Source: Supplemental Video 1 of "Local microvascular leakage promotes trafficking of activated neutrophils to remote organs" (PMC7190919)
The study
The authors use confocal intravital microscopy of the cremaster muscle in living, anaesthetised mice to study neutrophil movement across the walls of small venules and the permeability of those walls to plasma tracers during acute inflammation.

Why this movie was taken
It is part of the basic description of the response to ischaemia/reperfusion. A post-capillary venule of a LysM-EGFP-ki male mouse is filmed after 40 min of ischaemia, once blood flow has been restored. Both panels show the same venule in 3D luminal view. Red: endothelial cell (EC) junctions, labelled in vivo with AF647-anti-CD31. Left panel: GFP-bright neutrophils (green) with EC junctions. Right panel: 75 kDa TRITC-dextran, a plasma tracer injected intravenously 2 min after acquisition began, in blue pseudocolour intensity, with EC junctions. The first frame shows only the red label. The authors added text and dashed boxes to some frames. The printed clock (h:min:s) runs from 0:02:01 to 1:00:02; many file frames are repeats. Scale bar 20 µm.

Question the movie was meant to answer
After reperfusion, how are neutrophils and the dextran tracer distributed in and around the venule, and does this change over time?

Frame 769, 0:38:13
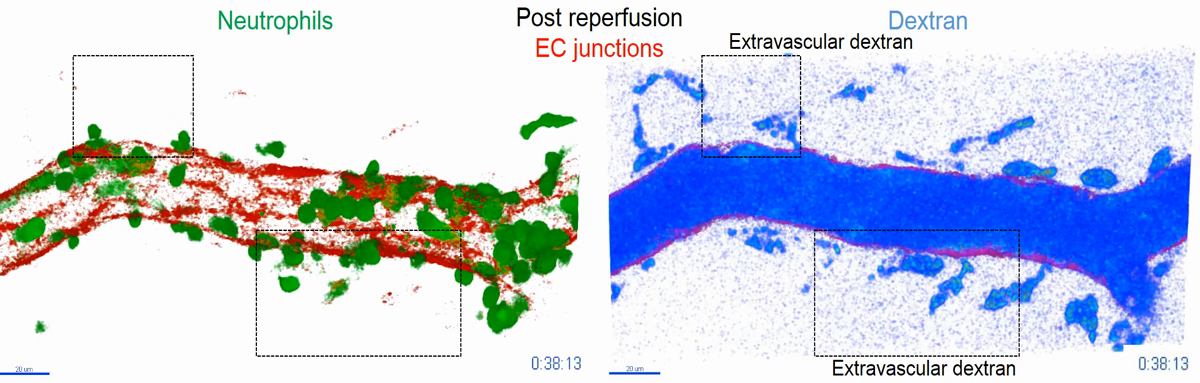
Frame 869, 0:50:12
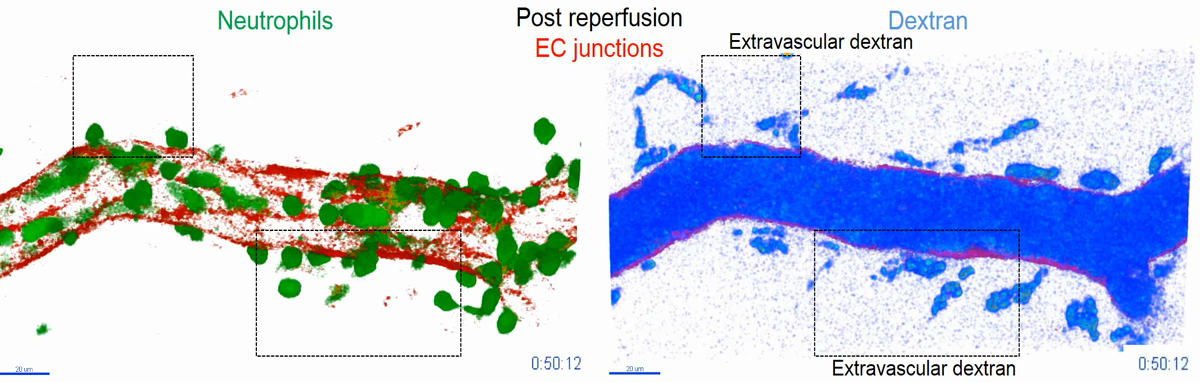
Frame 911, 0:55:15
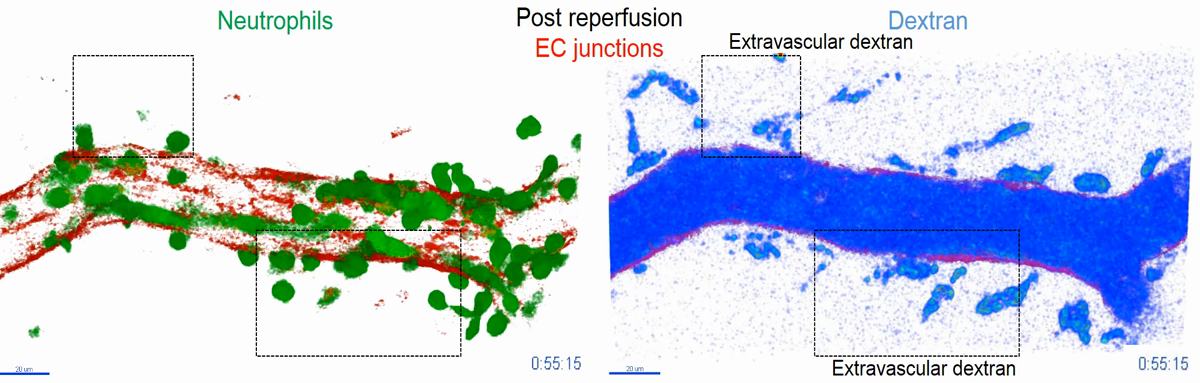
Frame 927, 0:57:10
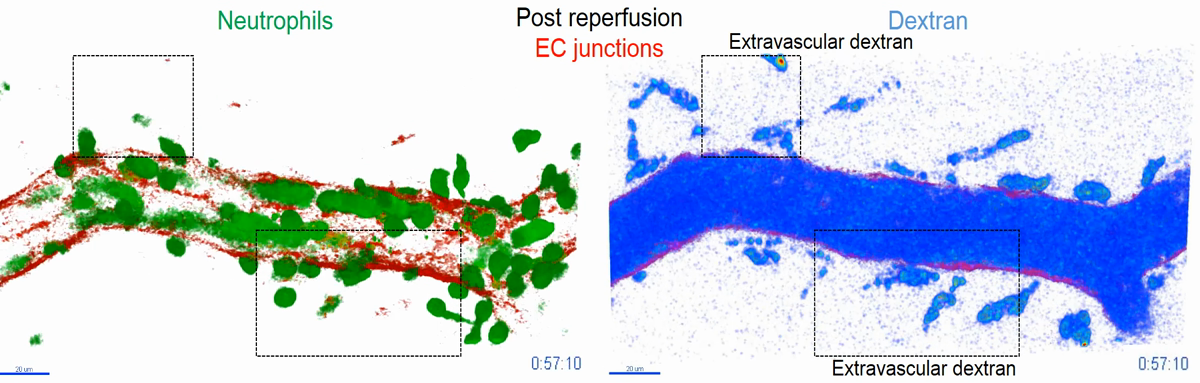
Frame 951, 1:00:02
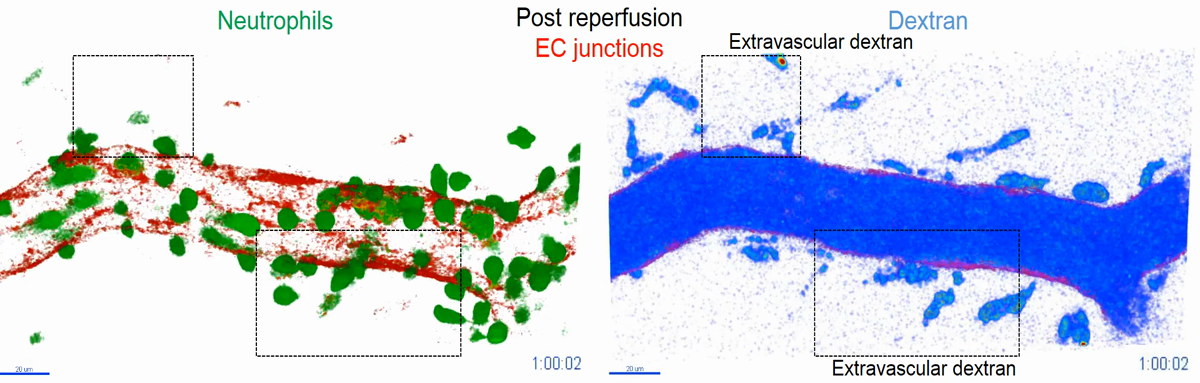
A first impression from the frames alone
Two extravascular neutrophil bodies stay joined by a thin strand for over ten minutes. Seen: two separate-looking bodies lie close together at 0:43:30; by 0:46:22 a strand about 1-2 µm thick joins them and is still present at 0:57:24. By 1:00:02 the connection has shortened or broken, leaving an elongated body and a smaller one. Inference: it may be one neutrophil stretched through a narrow passage with a stuck rear, a membrane tether between two cells, or a piece being pulled off. The duration is unusual for a simple retraction tail and suggests strong anchoring or a physical constraint.

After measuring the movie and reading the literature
Thin neutrophil strand breaks and reforms beside venule
In one recording, a thin green strand between two neutrophils that have just left a venule appears, breaks and reappears over about 14 minutes, and in the image it mostly lies over a stationary tracer-filled cell between them.

Late in this recording, two neutrophils that have left the venule near its side branch look joined by a thin strand. Three tests that would settle its nature cannot be run: there are no depth data, no membrane or nuclear label, and no marker for the cell beneath. What follows concerns a rendered projection of one event.

The strand is there. The movie repeats frames; a new picture comes about every 58 seconds. Body A leaves a cluster at 0:41 while body B stays against the wall. From 0:45:10 a strand 1.4-2.4 µm wide links them over 15-20 µm, centre to centre.

It does not last as claimed. With the printed dashed line removed, the bodies are unlinked in 3 of 3 pictures before 0:45; over the next 16 pictures they are clearly linked in 10, faintly in 2 and unlinked in 4. The longest clear run is three pictures, about two minutes. The break moves: mid-gap, near B, or near A. The link recurs over about 14 minutes; it does not hold, which removes the main argument for strong anchoring.

Aligning the dextran panel (r=0.98) places a stationary tracer-filled perivascular cell between them. In 8 of 10 clearly linked pictures most thin green lies on it, above area expectation, but in one (frame 911) none does and one is uninformative; the cell fills much of the gap, so this is weak evidence of contact. It was mostly free of green, apart from a small patch and rim, until A crossed it.

My reading, about 50%, is that two separate neutrophils have short processes that intermittently meet or overlap here. The main rival, about 30%, is A's rear held where it crossed: A tapers towards the strand in three pictures and weak signal remains in two of four breaks, both of which count against my reading. One stretched cell is unlikely because two sizeable bodies are apart beforehand; a stable tether is unlikely because the link breaks. That the tracer-filled cell is a macrophage, or matters at all, is untested.

The paper does not report the strand. It states that perivascular cells took up dextran and were excluded from analysis; Figure 1A shows such cells at 60 minutes but not this interval. Figure 2 and the supplement add nothing. The nearest work opened, PMC13694715, describes neutrophils held by long tails at cremaster venules, with about 12 minutes' attachment in wild type; PMC10431918 describes delayed tail release. PMC9672103 finds exit hotspots mostly near mast cells, not macrophages. What is left as new is a link that breaks and reforms over a tracer-filled cell. It was not seen in the one other movie able to test it.

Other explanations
1. A's retained, sometimes sub-threshold rear, anchored where it crossed the tracer-filled cell (0.30). For: A crossed there at 793-811; taper on A; weak residual signal in 861 and 951; retained tails are known. Against: background level between A and B in 3 of 3 pre-strand pictures and in 843 and 919; break once on A's side (919).
2. Stable tether or nanotube between two cells (0.05). Against: 4 of 16 broken, 2 faint; width and route change.
3. One neutrophil stretched through a narrow passage (0.03). Against: two sizeable bodies apart before the strand. Nuclei were not labelled.
4. Green belongs to the perivascular cell (weak GFP) or is dextran bleed-through (0.05). For: another perivascular cell shows patchy dim green; this one has a small green patch (6-17%) before A crosses. Against: it was tracer-bright yet mostly green-free until then; the strand moves.
5. Rendering artefact (0.02). The dashed line does cut the strand; the gaps in 843 and 861 lie away from it, the one in 919 lies beside it. Field shift and clipped cell bottoms from 927 make the last 4 pictures less reliable.
Remainder: a third thin cell or unrelated overlap in depth.

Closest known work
Nearest, opened (passages): PMC13694715, GPR84. Same tissue, reporter and kind of imaging; wild-type neutrophils stay attached to the venular exit site ~12 min, ~80% of knockout ones >30 min, with elongated tails, tethers and fragments. Differs: attachment is to the wall, by one cell.
Opened (passages): PMC10431918, CD31: delayed uropod detachment and elongation of extravasating Lyz2-GFP neutrophils, citing Hyun 2012 (not opened). Differs: ear skin, wall-anchored single cells.
Opened (passages): PMC9672103: ~70% of neutrophil exit hotspots <10 µm from mast cells, <20% near macrophages in cremaster. Differs: no strands; it also speaks against macrophages as the usual exit partner.
Not opened (listing only): PMC3736131 and PMC7014225, neutrophil cytonemes and microbes; PMC5854356, neutrophil-microglia contact in stroke.
Left as new: only that the link breaks and reforms between two extravascular neutrophils over a tracer-filled cell, in one event.

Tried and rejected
A first connectivity pass gave false gaps because the dashed line crosses the strand; redone with it interpolated out. The first overlap script crashed. The frame 793 strand measurement was discarded (seed off the cell). The perivascular cell's own green as main source: judged unlikely. Upper-right neutrophils in the same movie: cells part near 0:53-0:56, no lasting strand. Video 4 by eye: none seen. Literature on neutrophils crossing resident macrophages: no match. On re-checking, my earlier count of pictures overlapping the tracer-filled cell was corrected from 9 to 8 of 10, and the break in 843 from 'near B' to mid-gap.

